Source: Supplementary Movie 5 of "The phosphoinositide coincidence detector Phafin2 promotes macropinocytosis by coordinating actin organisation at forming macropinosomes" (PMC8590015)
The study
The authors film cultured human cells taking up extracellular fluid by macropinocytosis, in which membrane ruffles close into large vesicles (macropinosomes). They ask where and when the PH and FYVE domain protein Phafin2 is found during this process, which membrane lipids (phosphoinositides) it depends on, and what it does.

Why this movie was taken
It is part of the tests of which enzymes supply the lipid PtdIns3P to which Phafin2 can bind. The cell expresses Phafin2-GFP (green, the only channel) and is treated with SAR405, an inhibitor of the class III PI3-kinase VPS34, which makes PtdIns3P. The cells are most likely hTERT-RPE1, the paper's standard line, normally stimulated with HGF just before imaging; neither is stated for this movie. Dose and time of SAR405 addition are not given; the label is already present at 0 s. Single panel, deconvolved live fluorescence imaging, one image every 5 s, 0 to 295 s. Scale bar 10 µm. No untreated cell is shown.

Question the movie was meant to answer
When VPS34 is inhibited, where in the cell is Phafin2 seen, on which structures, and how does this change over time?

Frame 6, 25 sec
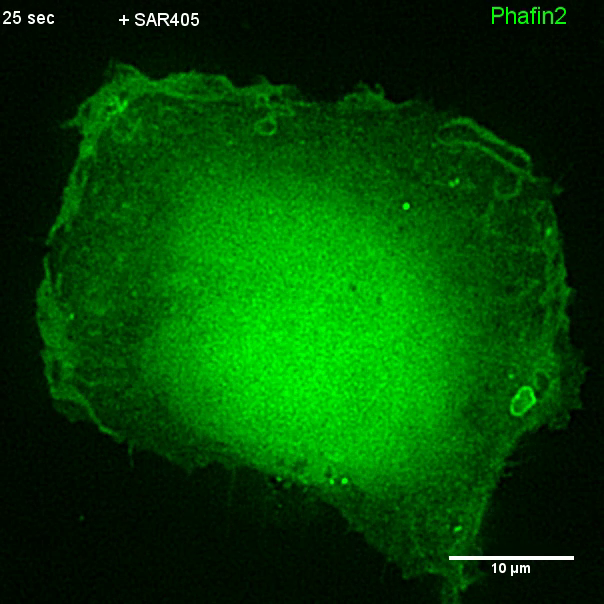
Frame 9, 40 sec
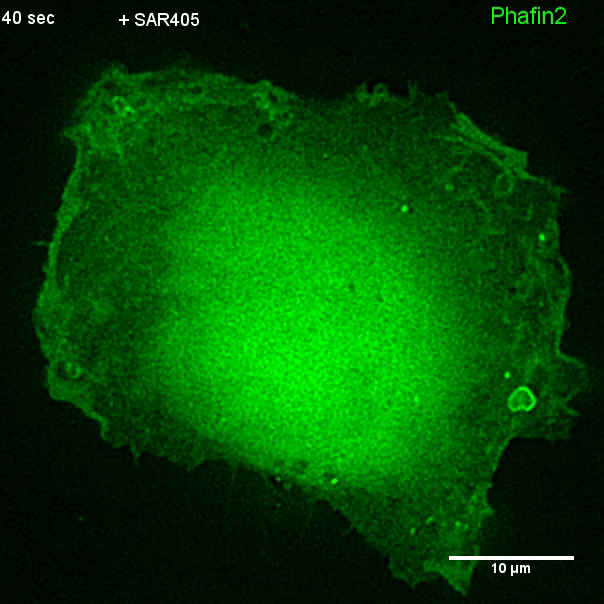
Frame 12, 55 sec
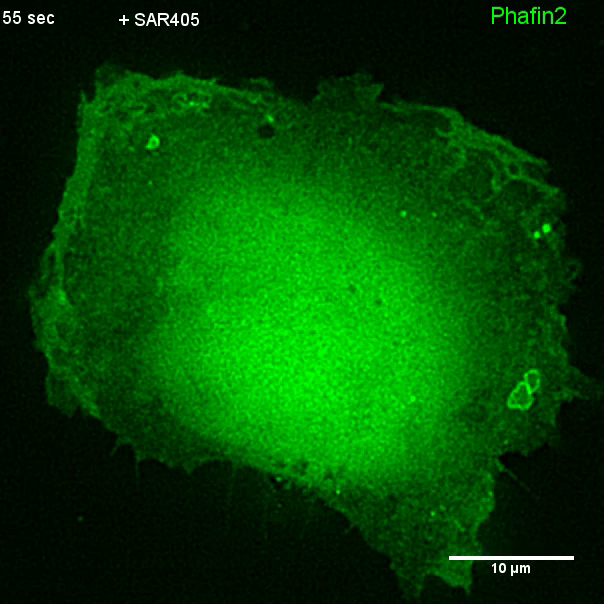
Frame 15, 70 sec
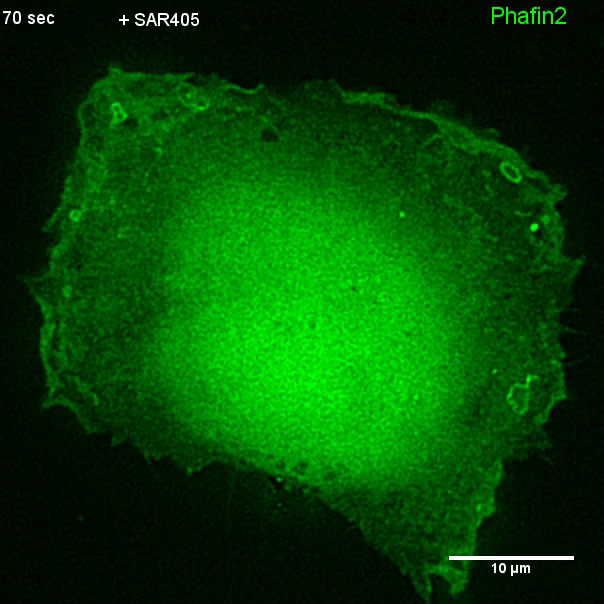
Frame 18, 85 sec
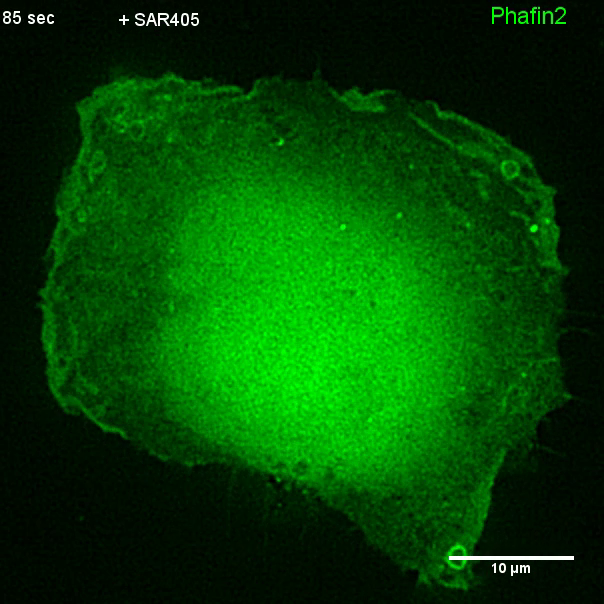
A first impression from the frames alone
Phafin2 returns to a bare macropinosome after about 40 s, then is lost again within 10-15 s. Seen: the ring is clear from 0 to 30 s. A dark lumen without a rim then stays in place from about 40 to 70 s, a faint rim appears on it at 75 s and a clear ring at 80 s, and only a crescent beside a small dark spot remains at 85 s. The lumen barely moves, so it can be followed through the gap. Context: in an untreated cell of the same study the lasting second binding starts within about 45 s. Inference: the second phase may begin on time under SAR405 but fail to last, perhaps because residual or non-VPS34 PtdIns3P cannot sustain it. That differs from a second phase that never starts. A brighter rim from folding or refocusing of a shrinking vesicle is the main alternative.

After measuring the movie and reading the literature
Phafin2 flashes back on some shrinking macropinosomes
In one cell given a VPS34 inhibitor, 2 of 7 large fluid-filled vesicles that had lost the protein Phafin2 briefly lit up with it again while they shrank and vanished or broke up; why this happens was not tested.

The cause of this event cannot be tested here. The SAR405 movie has one channel, one plane and one cell. The event is also not general: of seven macropinosomes that lost Phafin2 and were then seen to end, two relit clearly, two were ambiguous, and three vanished or faded without a visible flash.

Phafin2 normally binds a new macropinosome in a short burst, leaves, then returns slowly as the vesicle becomes an endosome. The first reader saw it return briefly to one vesicle under VPS34 inhibition and suggested a second phase that starts on time but fails.

The observation holds. The vesicle is bright until about 30 s and rimless from 40 to 70 s. It has a faint ring at 75 s and a strong one at 80 s, with about 63-71% of the first signal. No whole-frame focus change occurs. Refilling of a dark lumen with cytosol could not give such an excess.

The interpretation does not hold. The second ring is not lost from a lasting vesicle: it shrinks to a crescent and the vesicle is gone at 90 s. A second vesicle does the same at 285-295 s, about 200 s after its first burst. The true second phase in an untreated cell is slow, and the vesicle keeps its size. Collapse fits these two vesicles better than a clock.

One vesicle in an untreated cell with a membrane marker is similar. As it shrank, Phafin2 on its rim rose from 51 to 96 while the marker fell from 144 to 114. Folding would raise both. However, the marker also fell in a neighbour that did not shrink, and full disappearance was not seen. In the same movie another vesicle regained Phafin2 without shrinking as a bright neighbour merged. Fusion is thus a serious rival, although no bright neighbour is in plane at the two SAR405 events.

The source paper shows that many macropinosomes collapse before gaining PtdIns3P and suggests reconnection to the surface (Fig. 5). Its averaged SAR405 curve, Fig. 3m, would hide brief flashes. Neither the passages and figures I saw, nor the supplement search, nor six literature searches mention Phafin2 returning at collapse.

Seen: brief return with shrinkage in 2 of 7 vesicles of one treated cell, and a rise with shrinkage in one untreated vesicle. Untested: re-fusion with the surface, and PtdIns4P as the cue. A surface-exposure reporter and lipid probes in fast z-stacks would decide. This is a lead, not a finding.

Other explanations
1. Endosomal second phase that starts on time and fails (first reader), about 12%. For: vesicle 1 returns 35-40 s after loss. Against: the untreated second phase rises slowly on a round, size-stable vesicle; here the rise takes 5-10 s with shrinkage, and the tip vesicle's comes about 200 s after its first burst. 

2. Fusion with another vesicle, about 20%. For: in Movie 1 a second vesicle gained Phafin2 (55 to 83) without shrinking, starting as a bright neighbour merged, with its membrane marker stepping from 130 to 109. So return without collapse exists. Movie 13 shows a similar merge between frames 20 and 24. Against: vesicle 1's touching neighbour was dark and the tip vesicle had none in plane. 

3. Membrane folding alone, about 10%. For: the vesicles shrink, and no marker is present in the SAR405 cell. Against: no measurable rim beforehand; at most 2.25-fold concentration; the Movie 1 marker fell. 

4. New vesicle or local movement in depth, about 10%. Against: continuous position 40-80 s, no global focus change, two similar cases. Local z-motion is not excluded.

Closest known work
Nearest, opened in passages and figures: PMC8590015 (the source paper). Same: biphasic Phafin2, SAR405 loss of the second phase, collapse before PtdIns3P gain, suggested reconnection to the surface. Left as new: Phafin2 itself coming back on some shrinking, already bare vesicles. 
Abstract openings only: PMC8325962 (Phafin2 recruits JIP4 to recycling tubules on macropinosomes; that is on PtdIns3P-positive vesicles) and PMC8355319 (PI3K and macropinosome sealing). 
Six searches returned no report of such a return.

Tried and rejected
Global focus, drift or splice: rejected. Bleaching: periphery mean 79 to 74 over the movie. Saturation: azimuthal-mean rim values below 255. Automatic scale-bar reading failed (21 px, wrong), so sizes are in pixels. 
Went against my reading: 3 of 7 bare vesicles ended without a flash and 2 were ambiguous; Movie 1 vesicle B regained Phafin2 without shrinking; marker fall also occurs in the size-stable Movie 1 neighbour; lumen signal rises in the shrinking Movie 1 vesicle (20 to 67), partly blur into a small ellipse, so part of its rim rise may be too. 
Unexplained: the tip vesicle's first lit period is long, about 80-250 s and fluctuating, which does not fit a clean 40 s burst. 
Not run: pHuji exposure test (no collapsing bare vesicle identified).

